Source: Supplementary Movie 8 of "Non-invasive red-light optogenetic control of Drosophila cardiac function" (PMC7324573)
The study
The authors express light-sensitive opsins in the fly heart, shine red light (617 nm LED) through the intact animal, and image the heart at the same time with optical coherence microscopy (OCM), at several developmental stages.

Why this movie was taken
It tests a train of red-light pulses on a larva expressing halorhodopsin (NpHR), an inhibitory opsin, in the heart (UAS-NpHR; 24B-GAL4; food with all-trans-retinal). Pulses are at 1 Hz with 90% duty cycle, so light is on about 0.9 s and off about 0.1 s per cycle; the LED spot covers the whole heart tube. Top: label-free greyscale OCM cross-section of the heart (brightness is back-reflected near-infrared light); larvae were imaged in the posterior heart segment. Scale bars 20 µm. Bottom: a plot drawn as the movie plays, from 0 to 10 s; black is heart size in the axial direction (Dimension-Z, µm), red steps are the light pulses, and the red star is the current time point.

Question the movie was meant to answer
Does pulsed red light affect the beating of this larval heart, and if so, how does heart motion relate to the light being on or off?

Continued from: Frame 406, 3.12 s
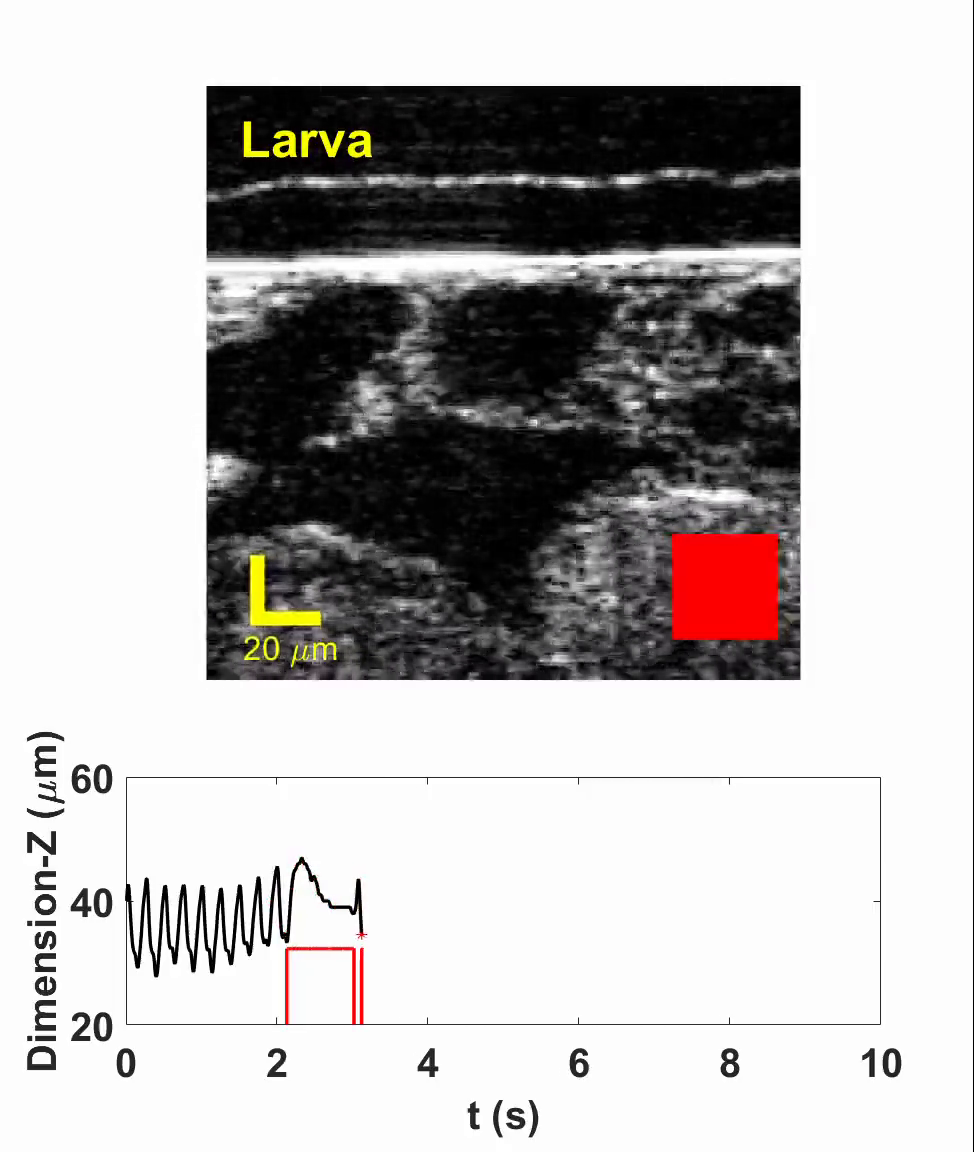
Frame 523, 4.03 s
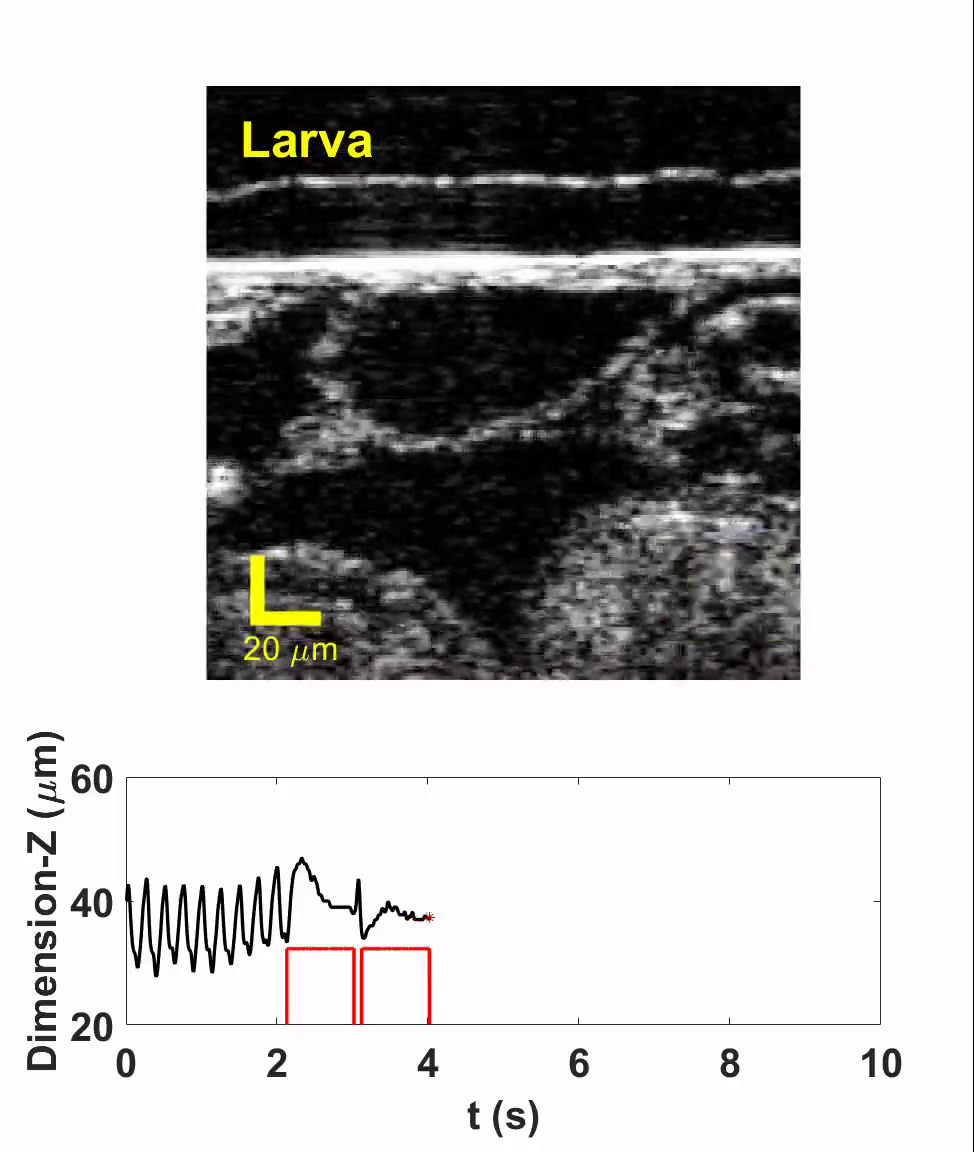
Halorhodopsin arrests the heart a second time, so the first pause is unlikely to have been a chance lapse. The beat already under way finishes, and the cardiomyocytes then let go under the light: the lumen is back to about 85 µm wide by 3.19 s and 95 µm by 3.3 s, from 50 µm. Light thus spared that contraction and did not prevent relaxation. For the rest of the pulse the side walls never snap inward, and the trace shows only ripples of about 1 µm, too small to count as beats.

Most of the refilling is quick. The chamber's cross-section reaches nine-tenths of its resting value within about 0.15 s, only slightly slower than before light, while axial size creeps from 34 to about 39 µm by 3.45 s as the ventral wall settles, then eases to 37 µm. Elastic recoil, alary-muscle tension and hemolymph entry can therefore refill the tube without a further beat. The axial peak is below the first pulse's 47 µm, perhaps because a single beat returned less hemolymph than the steady rhythm before light.

The light has just gone off with the chamber still relaxed. A contraction within the next 0.05 s or so would strengthen the case for rebound.

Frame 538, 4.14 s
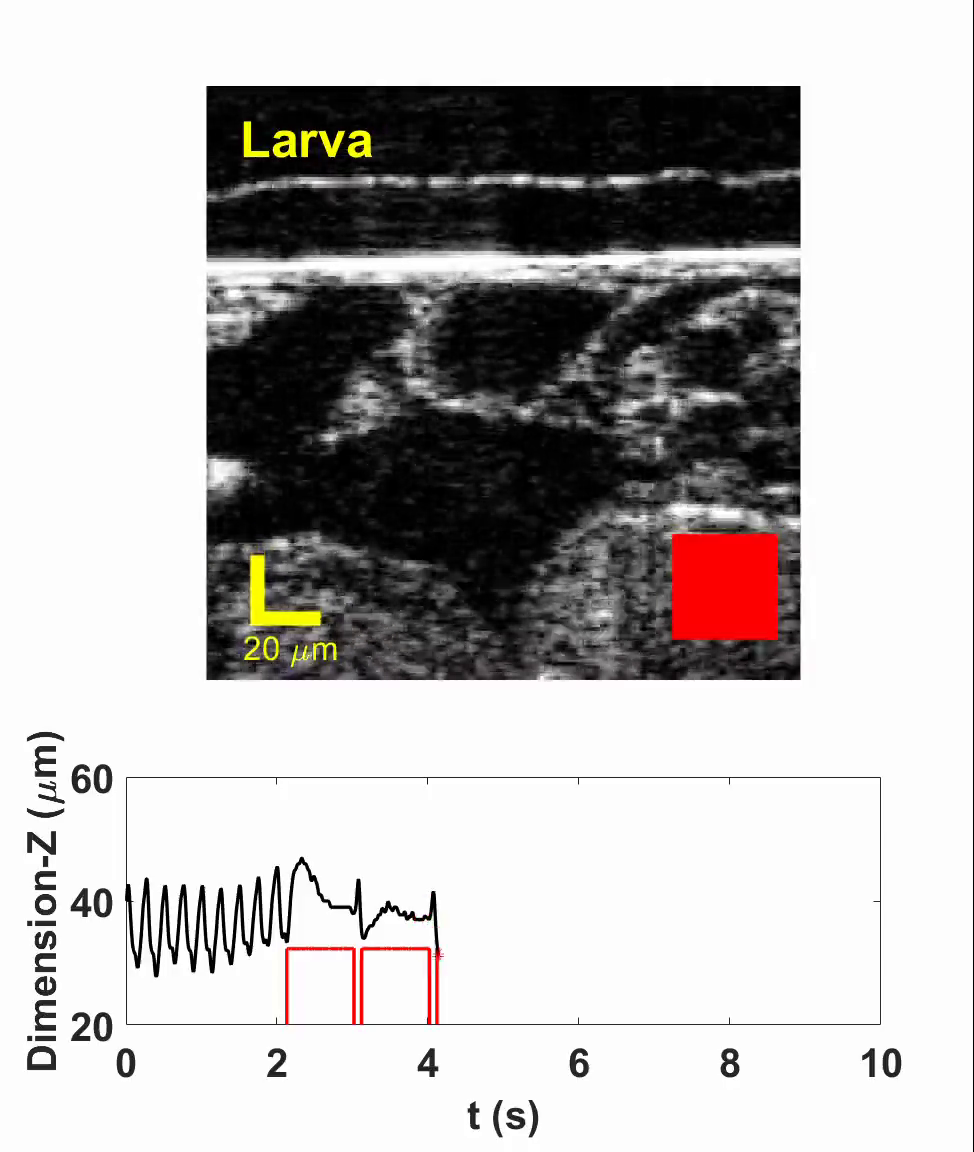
The heart fires again on release from light, so one short dark gap again yields one beat. The cardiomyocytes begin shortening within about 0.03–0.05 s of light-off, and the lumen narrows from over 95 to about 50 µm. Axial size rises from 37 to 41–42 µm as the tube rounds, then falls to about 31 µm. As before, the squeeze carries into the returning light.

The repeated short delay favours rebound excitation. One caution is that 1 s is about four resting beats, so a hidden pacemaker still running under the light could meet each gap at the same phase. Extrapolating the earlier rhythm, however, puts peaks near 3.0 and 4.0 s, whereas these came near 3.08 and 4.07 s. Light release therefore probably resets the pacemaker, though a small rate drift could also explain the offset.

The chamber is squeezed to a cross-section of about 1,170 µm², close to the 1,050 µm² of the beats before light, so a second spell of hyperpolarization has not weakened contraction.

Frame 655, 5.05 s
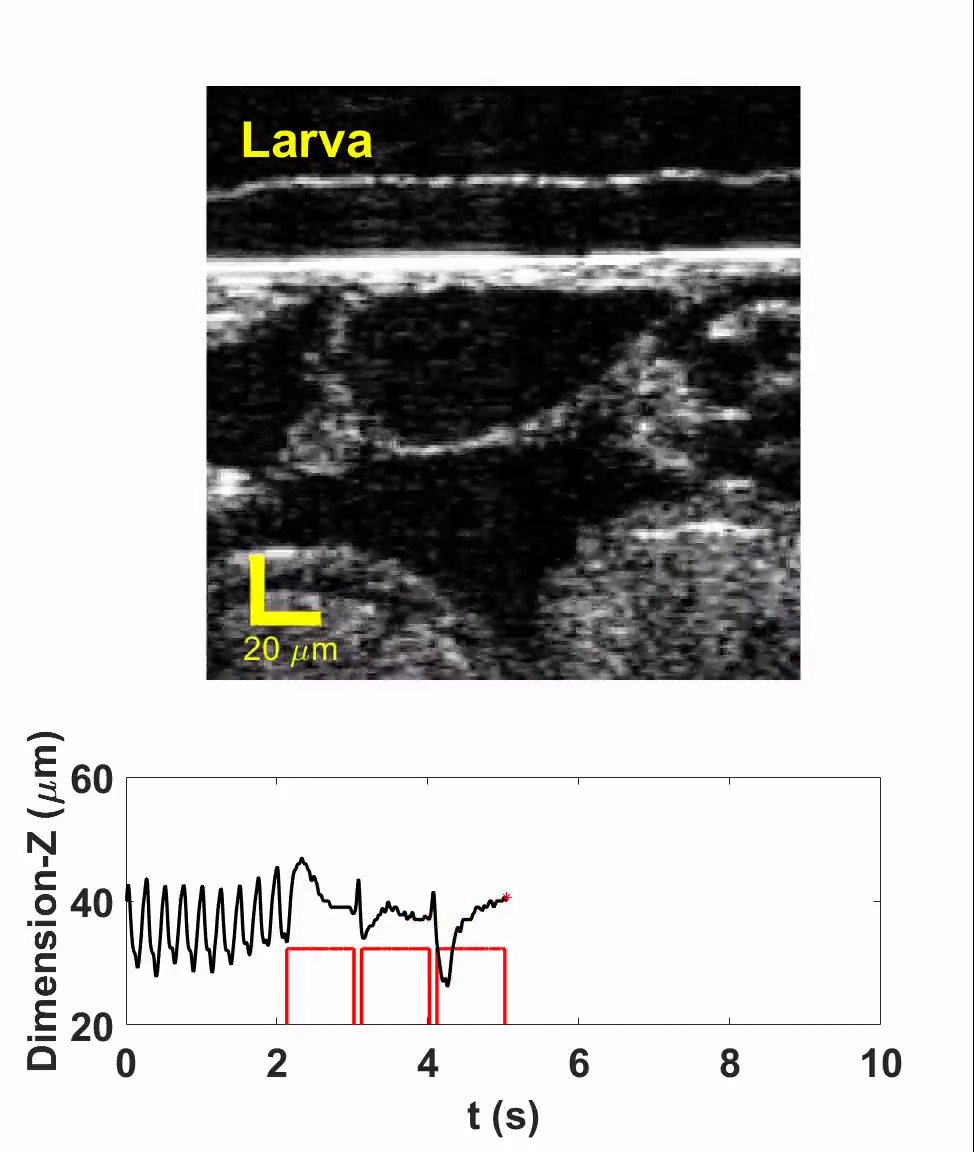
The heart is held relaxed by a third pulse, after the contraction from the last gap finishes and the tube reopens. The lumen has spread from about 50 to 80 µm by 4.24 s, just as axial size reaches its minimum, about 26–27 µm, so the emptied chamber reopens sideways first. This deep axial trough belongs to relaxation, not to a stronger squeeze.

Filling then has two phases. The lumen is about 90 µm wide by 4.33 s and the ventral wall drops quickly, reaching about 36 µm by 4.45 s; it then creeps to about 40 µm without the side walls snapping inward. Refilling nine-tenths of the way now takes about 0.3 s, twice as long as after the previous gap. Hemolymph probably enters quickly while recoil and alary tension pull on an empty tube, then slows as these forces balance; weaker alary or body-wall tension under continued light could add to the delay.

Across the three pulses, axial size started from very different values yet ended near 37–40 µm, which suggests a passive resting size when halorhodopsin silences the cardiomyocytes. The light is just off, with no clear squeeze yet.

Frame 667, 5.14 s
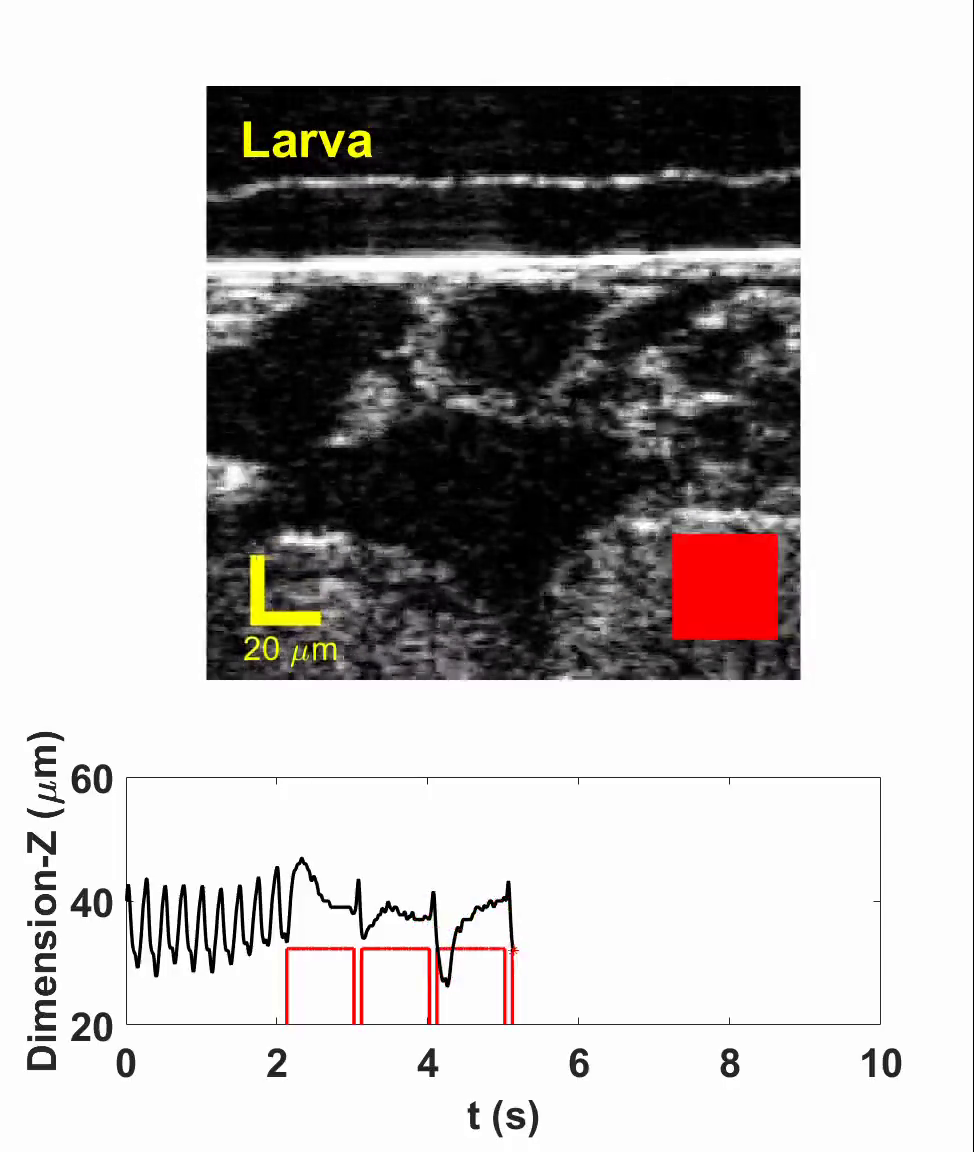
A third release from light yields a third contraction, so the heart now beats once per dark gap instead of about four times a second. The cardiomyocytes start shortening by 5.06 s, roughly 0.03–0.04 s after light-off, and axial size rises from about 40 to 43 µm as the tube rounds. Both dimensions then shrink: the lumen narrows from about 90 to 45 µm and depth falls to 32 µm, so the chamber is ejecting, mostly before the light returns.

Axial peaks near 3.08, 4.07 and 5.06 s keep almost the same delay after each light-off. That favours rebound excitation resetting the pacemaker, though a gap rate so near one-quarter of the resting rate still cannot exclude a hidden rhythm.

Tissue flanking the heart follows the contracting side wall, but less far. It is probably tethered through pericardial cells or alary muscle, and stretching those links would store tension for the sideways reopening seen after earlier beats.

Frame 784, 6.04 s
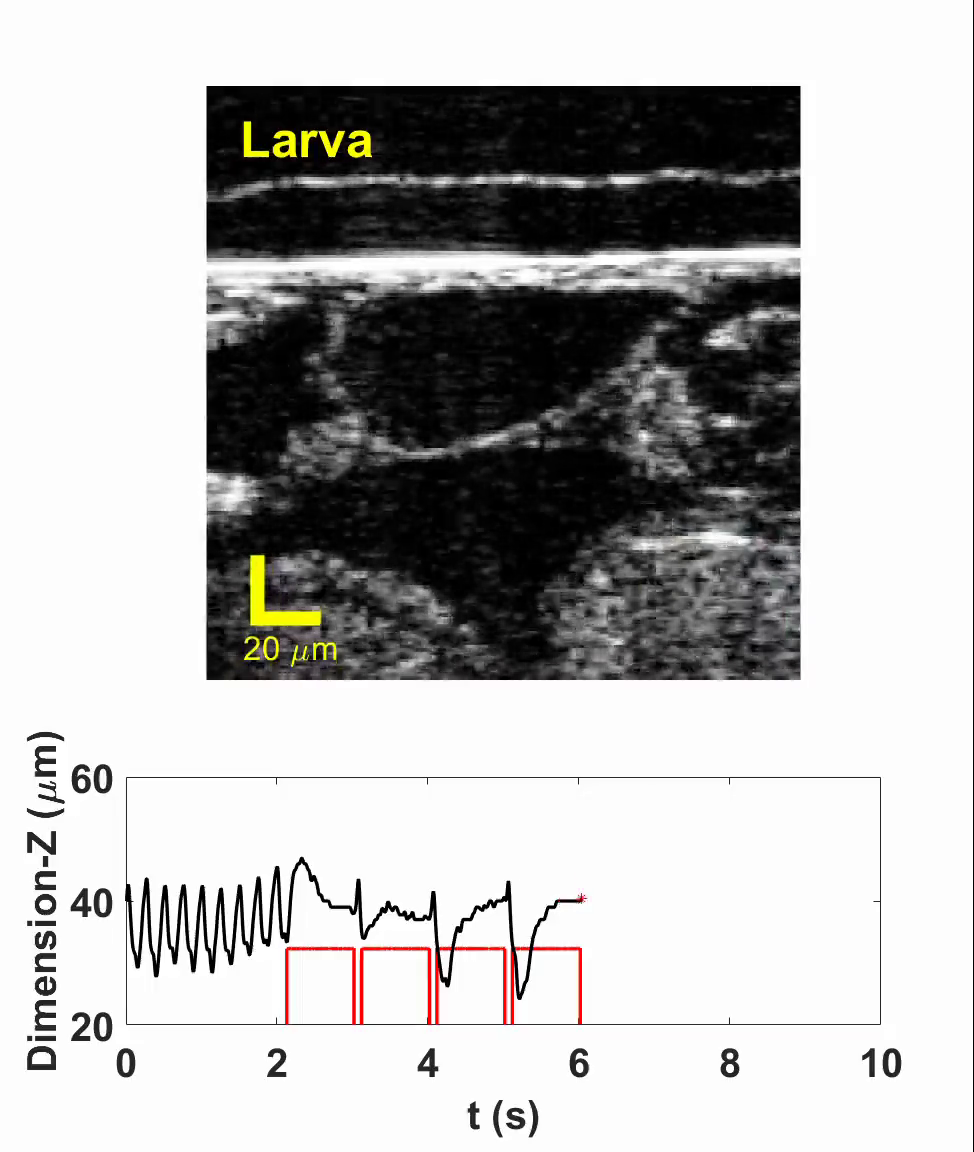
Halorhodopsin arrests the heart for a fourth time: the beat released in the last gap finishes, and none follows during 0.9 s of light. As the cardiomyocytes let go, the tube first reopens sideways, already about 77 µm wide by 5.25 s though only about 26 µm deep, just after a trough of 24 µm. The ventral wall then drops to about 36 µm by 5.44 s and slows to 40 µm by about 5.75 s. This decelerating approach again fits recoil and alary tension drawing hemolymph into a slack tube, but it is slower still, with about 0.4 s needed to refill nine-tenths of the way.

The plateau is the flattest yet, so no mechanical beat persists in this section. An electrical pacemaker oscillation too weak to trigger contraction could still run unseen.

Tissue beneath the heart sinks by about 6 µm as the chamber fills, partly pushed by the expanding heart. It has also settled deeper in each gap, about 17 µm lower now than before light, although the arrested chamber itself is no larger than after the first pulse. Body-wall muscle relaxing under 24B-driven opsin, or a change of posture, probably explains that slower drift; the same opsin and driver do hyperpolarize larval body-wall muscle (PMC6789470).

Light has just gone off and the side walls are still apart, so this gap again tests whether the beat follows release at the same short delay.

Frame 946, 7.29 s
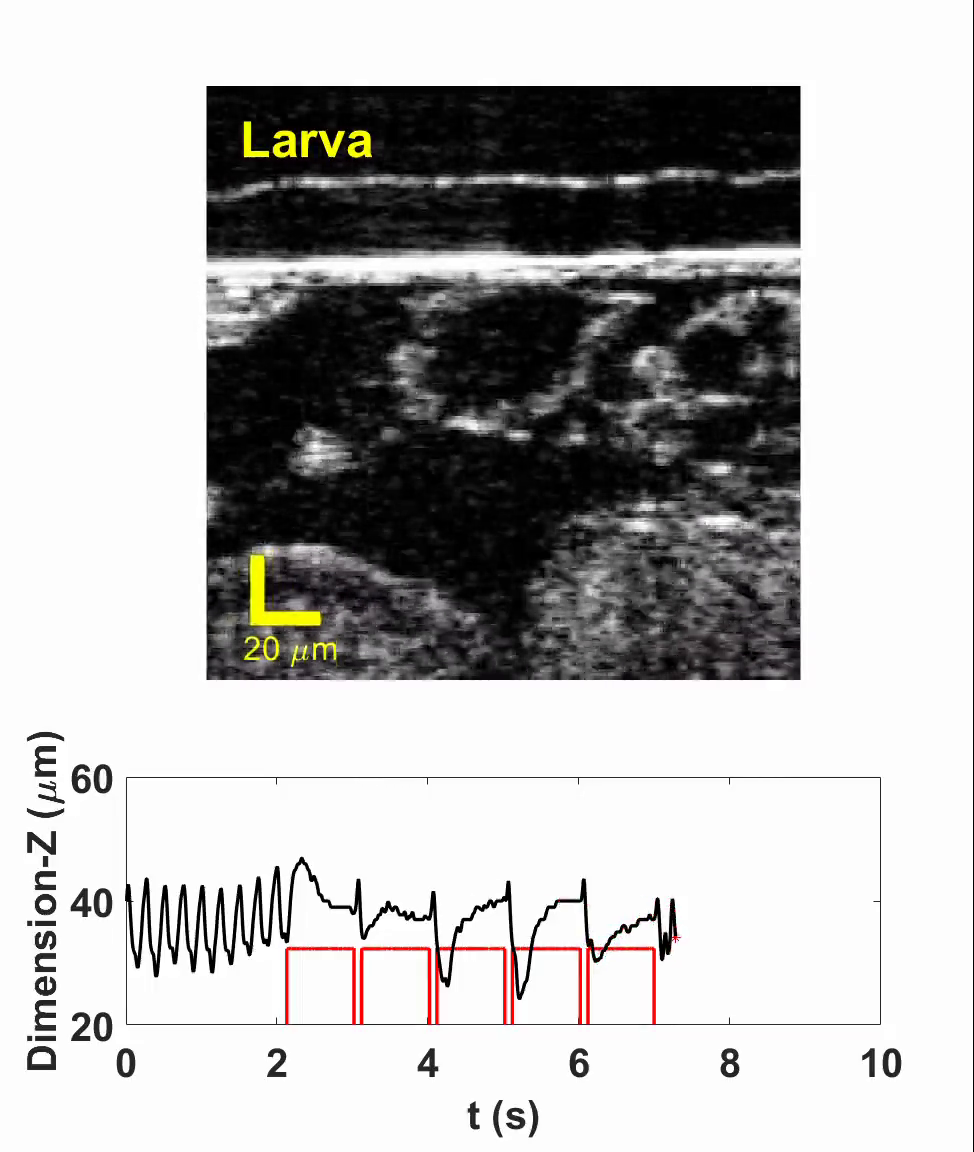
The pacemaker resumes repeated beating once the light stays off. As before, the fourth gap releases one contraction, peaking near 43 µm at about 6.07 s, and the fifth pulse then arrests the heart. The reopened tube fills slowly from about 30 to 37 µm without its side walls snapping inward, close to the earlier resting size.

Light ends near 7.0 s, and a contraction peaks about 0.04–0.05 s later, the fifth release with nearly the same delay. This time no pulse follows at 7.1 s, and a second peak of about 40 µm comes near 7.24 s, launched from a chamber only about 80 µm wide and not yet fully refilled. The lumen is now round, about 45–50 µm across with thick side walls, so the cardiomyocytes are contracting again. Renewed light, rather than exhaustion after a rebound, therefore probably prevented second beats earlier.

The 0.2 s interval is slightly shorter than the resting 0.25 s, perhaps a brief post-inhibitory speeding; one interval cannot establish that. Recovery this fast fits halorhodopsin ceasing to pump as soon as the light ends and leaving the contractile machinery unharmed.

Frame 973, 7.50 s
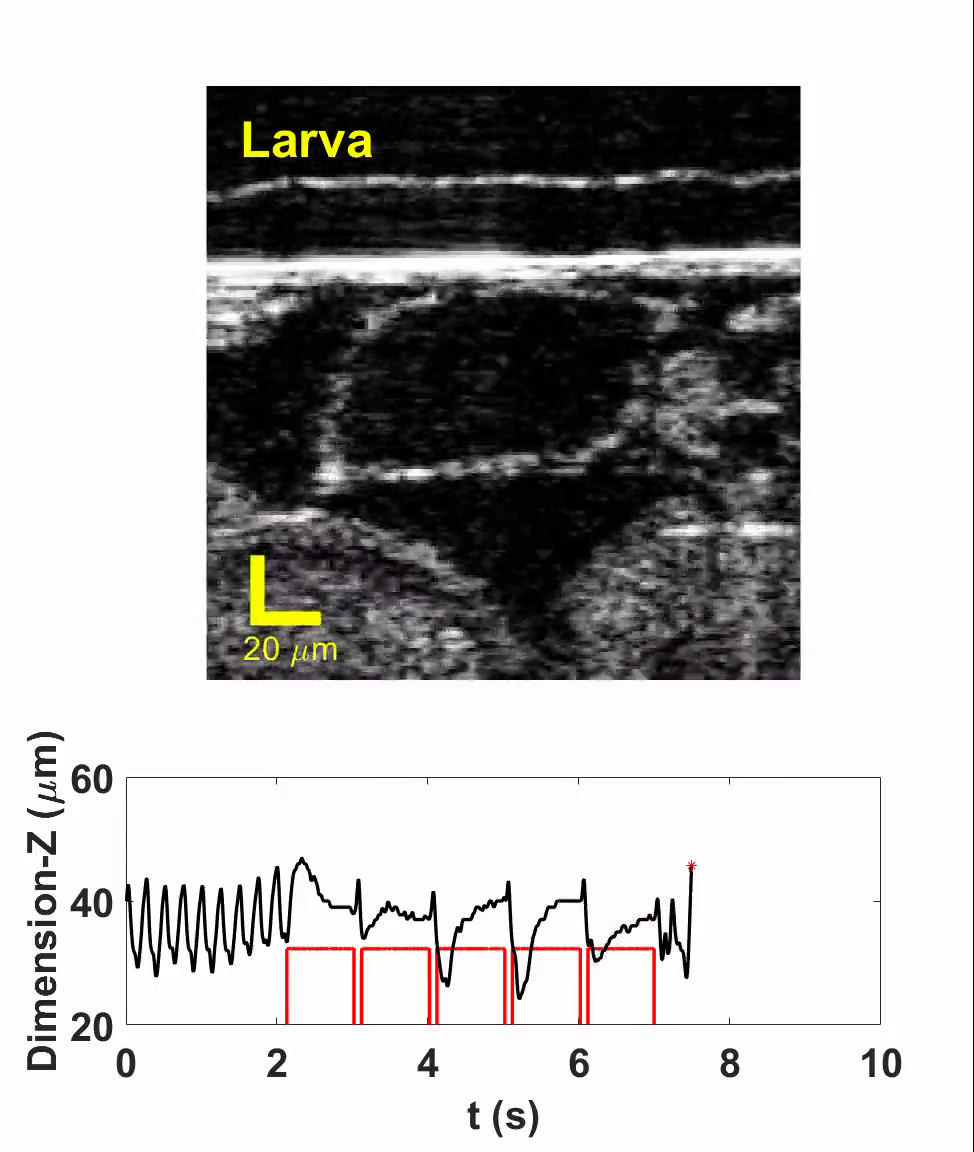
Without light, the heart completes a full cycle and refills vigorously. The cardiomyocytes hold the lumen at about 43–50 µm wide from 7.29 until 7.40 s, then let go abruptly. By 7.43 s the tube has sprung sideways with its ventral wall oblique and its depth near 27 µm, and by 7.47 s it is close to 95 µm wide.

Depth then climbs to about 46 µm by 7.50 s while the chamber stays over 90 µm wide, so this is mostly true filling; one side wall has just begun drawing inward. The tissue flanking the heart on the left rises as the fluid space shrinks, consistent with hemolymph moving from body cavity into heart. The chamber refills within about 0.1 s, as before light, whereas under light this took progressively longer, up to 0.4–0.5 s in the last two pulses. Halorhodopsin driven by 24B may therefore also have weakened alary or body-wall muscle, though that is a guess.

This squeeze lasted about twice as long as the resting ones, and the next axial peak comes about 0.26 s after the one at 7.24 s, so the pacemaker shows no sustained speeding yet.

